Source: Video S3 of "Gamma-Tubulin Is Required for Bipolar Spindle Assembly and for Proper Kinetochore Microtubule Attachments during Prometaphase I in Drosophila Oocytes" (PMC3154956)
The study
Drosophila oocytes build their first meiotic spindle without centrosomes. The authors examine fixed and living oocytes with mutations in γtub37C, the gene for the germline γ-tubulin, to test whether this protein has a role in the meiosis I spindle and chromosomes.

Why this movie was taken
It is part of the live imaging of mutant oocytes. It shows one living oocyte, about stage 13, from a female with the missense mutation γtub37C P162L, in prometaphase I; the spindle was already present when filming began. The oocyte was injected with OliGreen, which labels DNA (yellow in the caption, greenish to cyan in the frames), and rhodamine-conjugated tubulin, which labels microtubules (blue). Single panel; each frame is a confocal projection of a 10-slice Z stack with 1 µm steps, about 45 s apart. The printed clock runs from 0.00 to 44.84 min in the frames supplied. Scale bar 5 µm.

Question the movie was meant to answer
How do the shape and position of the spindle, and the arrangement of the chromosomes, behave over time in this mutant oocyte?

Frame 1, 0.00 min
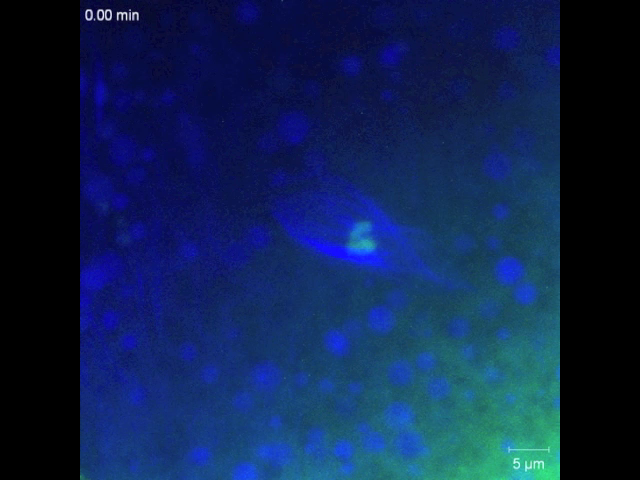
The oocyte is holding its four chromosome pairs in a meiosis I spindle built without centrosomes. In work on wild-type Drosophila oocytes, microtubules gather around the condensed chromosomes after nuclear envelope breakdown, and motors such as the kinesin-14 Ncd bundle them and draw their ends into two tapered poles. Crossovers link most homologs, so pulling toward opposite poles puts the bivalents under tension, and the chromosomes come together in a compact mass near the spindle middle. γ-Tubulin nucleates microtubules elsewhere; the P162L mutation asks whether the germline form, γTub37C, is also needed here, for building the spindle or for aligning chromosomes.

At the start, this mutant has assembled a large bipolar array, so γTub37C P162L still permits microtubule assembly and bundling. Rhodamine-tubulin shows an asymmetric spindle roughly 25 µm long: one end is broad and poorly focused, while the other narrows to a thin, faint tail. Microtubules are densest in a bundle along one flank. OliGreen-labelled chromosomes lie against that bundle as a bent, lobed mass rather than a smooth compact one, suggesting incomplete alignment, though prometaphase alone could explain this. The surrounding round bodies are probably yolk or lipid droplets, not spindle parts.

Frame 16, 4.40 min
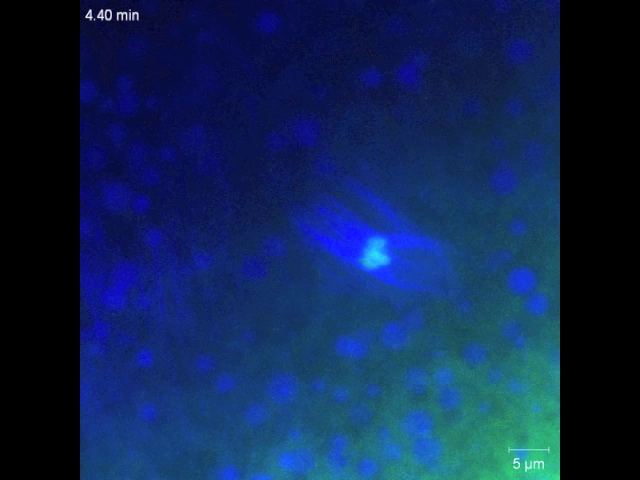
The mutant spindle is reorganising its microtubules without gaining focus at its poles. The single dense flank bundle has given way to several separate bundles. By about 1.8 min a second strong one marks the opposite flank, and from 2.6 min others run up to the chromosomes and fan out beyond them. The end that had tapered to a tail becomes broad and frayed by 4.4 min, so that taper was not a stable pole. Probably microtubules are bundled locally, while the crosslinking that should gather their ends is too weak or unbalanced; rotation of the spindle about its long axis could also expose different bundles.

The chromosomes close much of the gap between their lobes and form a more compact, still notched cluster, now overlapped by more tubulin signal. This could reflect bivalents drawn together by new bundle contacts, or a changed viewing angle. The neighbouring droplets shift similarly, so most of the spindle's displacement is shared movement of cytoplasm or sample, not spindle migration.

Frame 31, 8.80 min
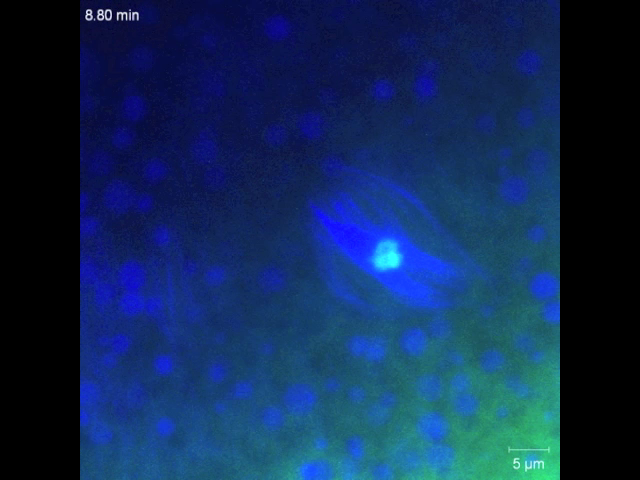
The mutant spindle is sorting its microtubules into a dense core through the chromosomes and a loose outer cage. On the far side of the chromosomes, the half-spindle that held separate bundles with a gap between them fills in from about 6 min into a thick band. Meanwhile outer bundles stand apart as thin arcs: one bows away along one flank, and a fainter one becomes distinct along the other by 8.8 min. Bundling is therefore active, but it does not unite the whole array. The core now narrows toward one end, while the opposite end stays blunt and split, and the arcs bypass the narrowed pole. Probably crosslinking motors gather the core and fail to capture the outer bundles; rotation could also bring some arcs into view.

The chromosomes contract from a notched, elongated cluster into a rounder mass within the core. Balanced pulling on the bivalents could do this, but so could their turning end-on, so compaction alone does not prove correct attachment.

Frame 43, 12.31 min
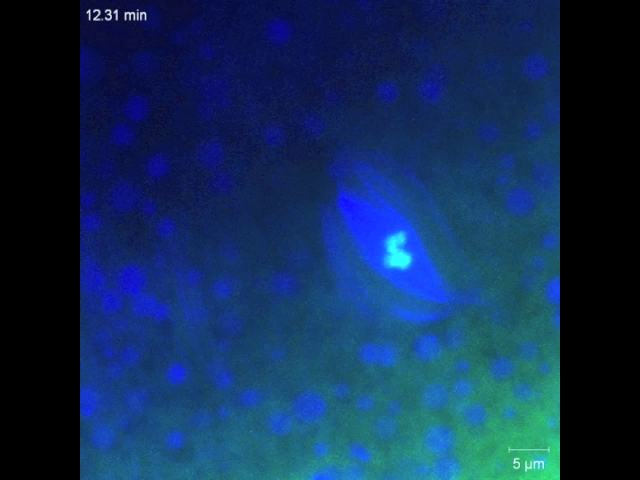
The mutant spindle is gathering its core into a more coherent bipolar body, while the microtubules outside it remain uncaptured. Until about 10.5 min the blunt half was still split into bundles; by 12.31 min most have merged into a spindle-shaped core tapered at both ends. One bundle is left beneath the newer pole as a separate arc, a faint tail runs past it, and other arcs persist on both flanks. So γTub37C P162L still permits pole tapering, probably by motor-driven bundling, but that focusing does not draw in the whole array. The core also turns relative to the droplets, mainly as its opposite end swings, so rotation could hide some gaps.

The chromosomes lose their rounded form as the core tidies, opening into a notched mass about 5 µm long, oblique to the spindle axis. Their earlier compaction was therefore not stable alignment. Unbalanced pulling on bivalents could separate the lobes, or turning could expose them; individual bivalents cannot be resolved.

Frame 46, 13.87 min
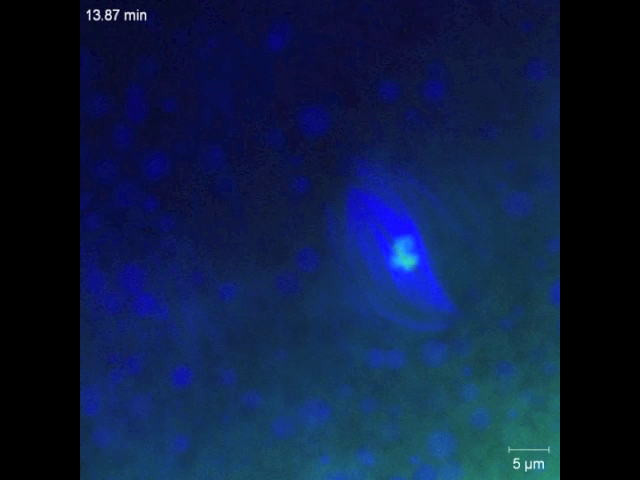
The mutant spindle's core proves less unified than it looked: its microtubules again lie in separate bundles on one side. By 13.87 min the densest bundle runs through the chromosomes to the still-tapered pole, while a weaker one parts from it beside the chromosomes across a thin gap. The opposite pole is blunter, and the arc beneath the tapered pole now extends along the flank without joining it. Local bundling thus persists, probably without enough crosslinking to bind neighbouring bundles stably. The imaged depth also shifted, since different droplets are in view, and tubulin, DNA and background all dim together, so the dimming is not evidence of depolymerisation. The fusion reported at 12.31 min may partly have been brighter signal hiding gaps.

The chromosomes stay within the core as a notched, slightly shorter mass, still without smooth alignment. They move about as far as nearby droplets, so they are carried along with the cytoplasm or sample, while the core turns a few degrees more.

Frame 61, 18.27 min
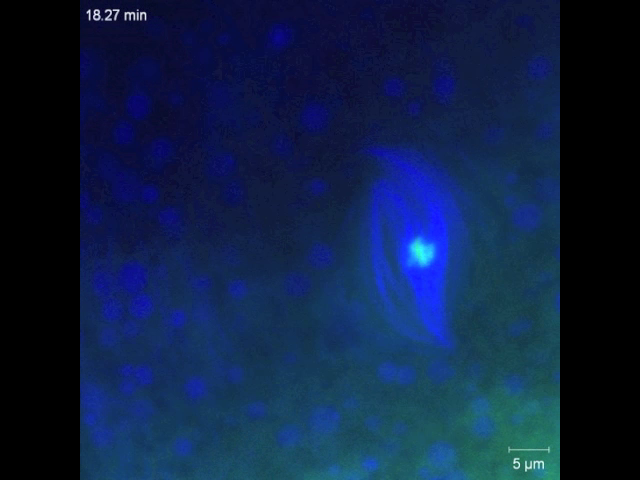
The mutant spindle now brings a stray arc toward one pole while losing cohesion along its flank. The arc that ran beneath the tapered pole closes on it through about 16-17 min, and by 18.27 min the two meet at a shared tip. This weakens my earlier view that outer bundles cannot be captured, though overlap in projection could mimic joining. On the same flank, a bundle that reached toward the chromosomes at 17.39 min now bows away, leaving a gap of roughly 2 µm. The opposite end spreads into a bent sheet with a hooked tip. Crosslinking probably gathers ends at one pole but holds neighbouring bundles together poorly.

The array appears longer, about 26 µm, and turns some 20° relative to the droplets; tilting and rotation could contribute to both, and to the gap. The chromosomes pass through a three-lobed form before compacting to about 3.5 µm, staying with the denser bundles. Their arrangement is still changing, and whether the bivalents are correctly oriented cannot be seen.

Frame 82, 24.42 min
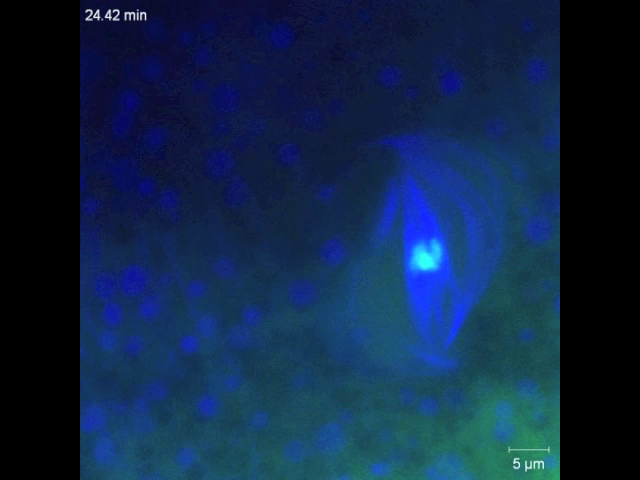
The mutant spindle is splitting and rebuilding its core as its outer microtubules spread away. From about 20 min the core opens into two main bundles that still meet near one pole, while arcs on both flanks bow outward. The chromosomes stretch across the two bundles as a lobed bar about 5 µm wide, perhaps because bivalents are held by both. By 23.54 min tubulin is dense around the chromosomes again, the cluster has shortened to a notched mass of roughly 4 µm, and the second bundle lies mostly to one side.

By 24.42 min this core is narrow at both ends, within a cage widened from about 12 to 19 µm. The pole contact I noted at 18.27 min proves temporary or only apparent: a short bundle now lies beyond the core's tip, and the arc on that flank is reduced to a stub and faint haze. Probably crosslinks form locally but do not last, though rotation or a focus change could hide parts of bundles. No homolog separation is visible.

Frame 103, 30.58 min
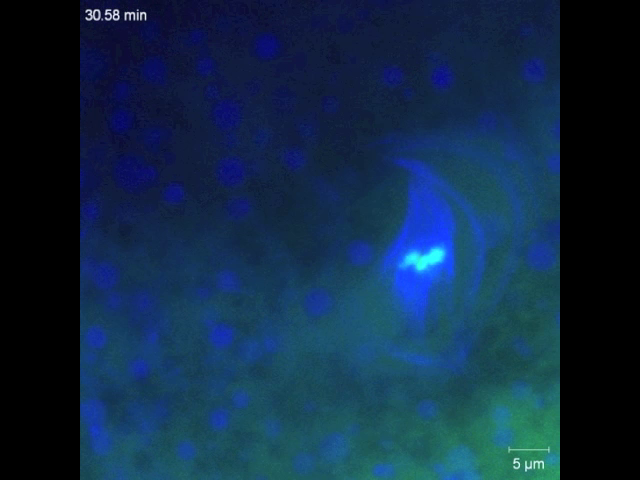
The mutant spindle is coming apart sideways again: bundles peel off its core, and the chromosomes spread across the widening body. From about 26 min the half-spindle with the blunter end opens into separate strands. A gap then forms along one flank, and by 30.58 min that bundle is a free arc, still converging on the core near the opposite, hooked pole. The blunt half is now short and frayed, with a crosswise bundle lying beyond it. Pole focusing therefore outlasts side-to-side cohesion, probably because lateral crosslinks fail, though rotation or a focus change could exaggerate the gaps.

The chromosomes lengthen from a notched mass of about 4 µm to a thin zigzag bar of 5-6 µm across the axis. It resembles a plate, but bivalents held by diverging bundles, or a turned cluster, would look similar. From 27.9 to 29.7 min a faint speck of DNA also trails from one end of the cluster toward the flank, perhaps a small chromosome leaving the mass; it is lost from view by 30.58 min.

Nearby droplets drift 2–3 µm in different directions while the chromosomes barely move, so here the spindle holds its position as cytoplasm flows past.

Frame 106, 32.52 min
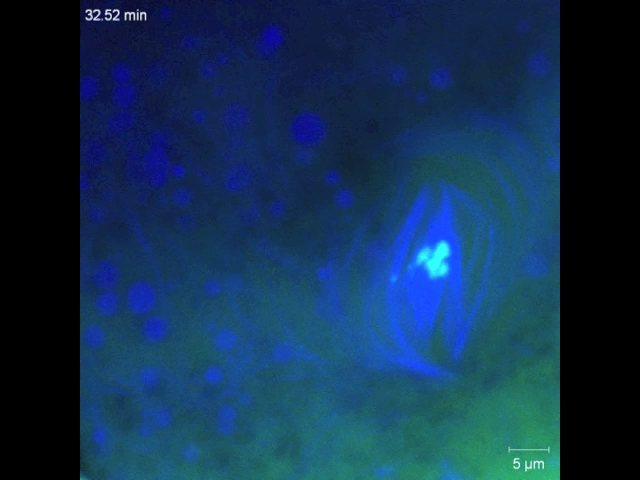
The mutant spindle now resembles several slender spindles side by side, and a small DNA body lies apart from the main chromosomes. A dense bundle along one flank is separated from the chromosome-bearing core, which itself splits beyond the chromosomes; the once-hooked pole has two tips about 2.5 µm apart, and the opposite pole has several. This weakens my view that pole focusing outlasts side-to-side cohesion. The "crosswise bundle" at 30.58 min was probably the end of this curved flank bundle. The clock skips almost 2 min and different droplets are in view, so refocusing may have revealed some of these bundles and the wide spread of faint cytoplasmic fibres.

The bar-like chromosome array gives way to a lobed cluster about 4.5 µm long, so it was not a stable plate. The detached dot sits on the flank bundle, about 3.5 µm from the cluster's edge and on the side where a faint speck trailed at 28.82 min, so it may be the same body refocused. Its size suggests a tiny fourth chromosome, which never crosses over in D. melanogaster; in wild type, fourths often lie out on the spindle during prometaphase and later rejoin the main mass (PMC7202005). This one lies sideways on a separate bundle, probably held by its microtubules.

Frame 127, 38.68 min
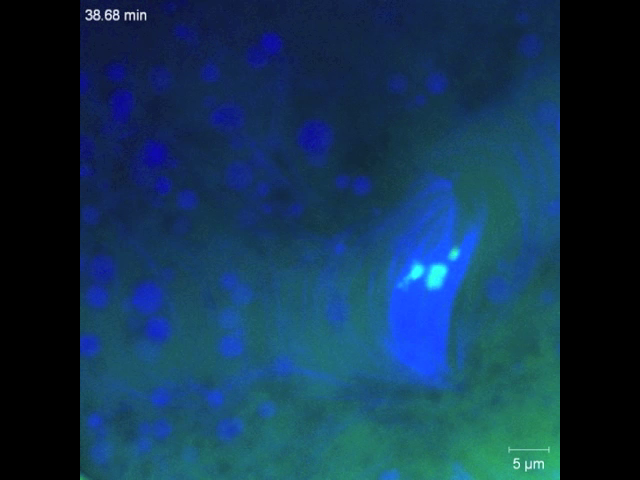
The mutant spindle reunites its side-by-side bundles, then splits again at one half while the chromosomes disperse. The flank bundle closes on the core between 33.4 and 35.2 min, and by 36.92 min most microtubules form one dense body. So the "several slender spindles" at 32.52 min were not a stable division. At 37.80 min one half begins to open, and by 38.68 min it has become fine strands and a thick bundle diverging across a cleft, while the other half stays broad and dense. Crosslinks probably form and fail repeatedly, though rotation could sharpen the split.

The chromosome cluster loosens into three distinct, very unequal bodies from about 34.3 min and finally spans some 7.5 µm; the smallest now rides the diverging bundle. Their line lies about 50° from the spindle axis and follows the splitting bundles, which does not look like ordinary anaphase. They may be the three large bivalents failing to stay together, but separated homologs cannot be excluded. The small DNA dot stays beside the flank but draws nearer: its gap to the nearest body shrinks from about 3 µm at 33.40 min to 2 µm at 37.80 min, and by 38.68 min it has become the tip of that body's tail. The dot therefore appears to rejoin the chromosomes, as a fourth chromosome might.

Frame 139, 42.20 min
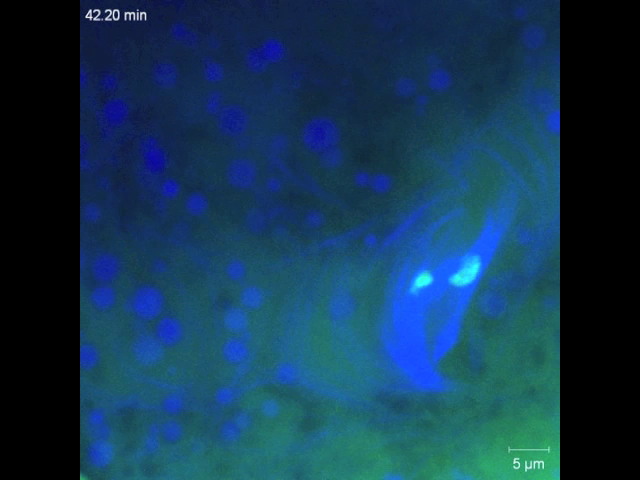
The mutant spindle is dividing lengthwise, and its chromosomes divide with it into two groups. The half that was broad and dense at 38.68 min shows a clear cleft by 41.32 min. By 42.20 min it is two bundles, one thick and one slender, bridged by weaker tubulin beside the chromosomes and converging on a shared pole. Beyond the chromosomes the slender side continues as a strong bundle, while the other frays into bowed strands. Probably crosslinks at that one pole hold while lateral ones fail.

The smallest of the three DNA bodies meets the middle one by 40.43 min, so the three bodies were not stable units. Their joint mass now lies on the flank bundle, with the other body on the opposite bundle about 5.5 µm away. The droplet beside the flank does not follow this shift, so flow alone is unlikely; rotation could widen the gap. The line between the groups is oblique, roughly 45° to the spindle axis, and each group seems to follow its own bundle. Bundle splitting is therefore a simpler reading than anaphase, but homolog pairing cannot be seen.

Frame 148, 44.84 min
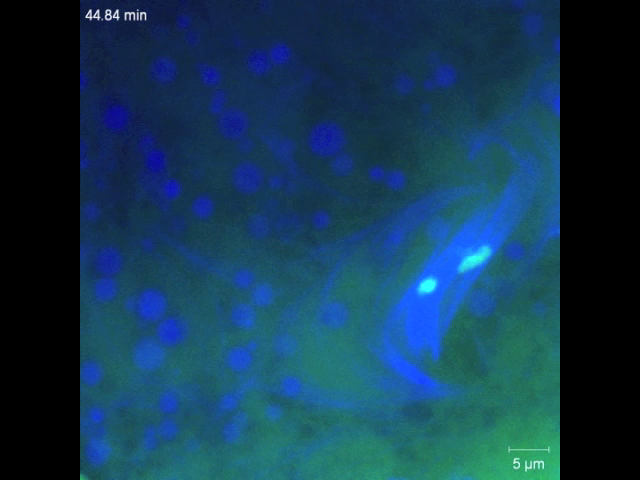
The mutant spindle now loses the one pole that still joined its bundles, while its microtubules rejoin beside the chromosomes. By 43.08 min the slender bundle ends in its own tip; by 44.84 min the thick one has split, leaving an outer arc alone at the old pole and a frayed core ending several micrometres short. This overturns my view that crosslinks hold there while lateral ones fail: both seem temporary. Rotation may exaggerate the break.

Denser tubulin now connects the two DNA groups, so they no longer sit on clearly separate bundles. The joint mass shows two lobes at 43.08 min, then becomes a bar close to the spindle's long direction. The groups lie nearly 7 µm apart, and the line between them has swung from about 45° to within about 30° of the spindle axis. That makes the separation look more pole-directed than before. Their unequal sizes and earlier wandering still favour misalignment, but premature homolog separation or a start of anaphase cannot be excluded.

Over 45 minutes, this γTub37C P162L oocyte maintains abundant microtubules, but neither spindle shape nor chromosome arrangement stabilises.

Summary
The oocyte builds its meiosis I spindle without centrosomes, so chromosomes, motors and crosslinkers must organise the microtubules. In γtub37C P162L, microtubules are plentiful and bundle throughout, but no arrangement lasts. The spindle starts asymmetric, with one dense flank bundle (0.00 min), then gathers a tapered bipolar core inside uncaptured outer arcs (12.31 min). This core opens into two bundles from about 20 min, re-forms within a wider cage (24.42 min), becomes several side-by-side bundles (32.52 min), reunites (36.92 min) and splits again (38.68–42.20 min). By 44.84 min tubulin reconnects beside the chromosomes while one pole breaks up.

The chromosomes cycle between notched clusters, a temporary bar (30.58 min), three unequal bodies (from about 34.3 min) and two unequal groups (42.20–44.84 min), often spreading as bundles diverge. Probably crosslinks among bundles and at poles form and fail repeatedly, leaving bivalents under shifting, unbalanced pulls.

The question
The movie answers this partly. In this oocyte, spindle shape is unstable: bipolar order appears (12.31 min) but does not last (24.42, 32.52, 38.68, 44.84 min). The long axis turns by roughly 100° in projection, mostly before about 19 min and after about 36 min, with a pause from about 19 to 29 min. The chromosomes shift about 12 µm, partly with surrounding cytoplasm or sample. They never hold a compact aligned mass and end as two groups nearly 7 µm apart (44.84 min), on a line within about 30° of the spindle axis.

The study's wild-type movie (Video S1) differs: one tapered spindle about 14–15 µm long keeps a single chromosome mass for 69 min and turns only about 15°. One oocyte of each kind still cannot prove that γTub37C loss of function causes the instability, but frayed and split-pole spindles, beside many normal bipolar ones, are reported in oocytes from another γTub37C mutant, APL10 (PMC3022845). Refocusing near 13.87 and 32.52 min, signal saturation, rotation and projection affect some apparent splits and fusions, and homolog pairing and orientation are not resolved.

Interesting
1. The spindle turns mainly in one direction, in two bouts with a pause between, while the surrounding droplets rotate by only a few degrees. A broad swirl of cytoplasm is therefore unlikely; weak anchoring, unbalanced bundles or local flow could turn it. I am fairly sure of the projected turn, unsure of its cause. Track the spindle in 3D with a cortical marker and droplets, in mutant and wild type.

2. Outer arcs surround a zone mostly free of droplets at 24.42 and 32.52 min. Faint fibres lie far from the chromosomes from about 10 min and fill much more of the cytoplasm after 32.52 min, partly because of refocusing. The arcs may follow membranes around the spindle, or arise from nucleation away from chromatin. Confidence is low; injected tubulin could contribute. Image an ER marker with a microtubule plus-end marker, using genetically encoded tubulin.

3. A small DNA dot sits beside a flank bundle (32.52–37.80 min), perhaps the speck that trailed from the cluster at about 28.8 min, and joins the nearest body's tail by 38.68 min. It may be a fourth chromosome that leaves and rejoins, as fourths do in wild-type prometaphase (PMC7202005). Its presence is clear, its identity a guess. Use fourth-chromosome FISH in fixed oocytes, with a kinetochore marker live.

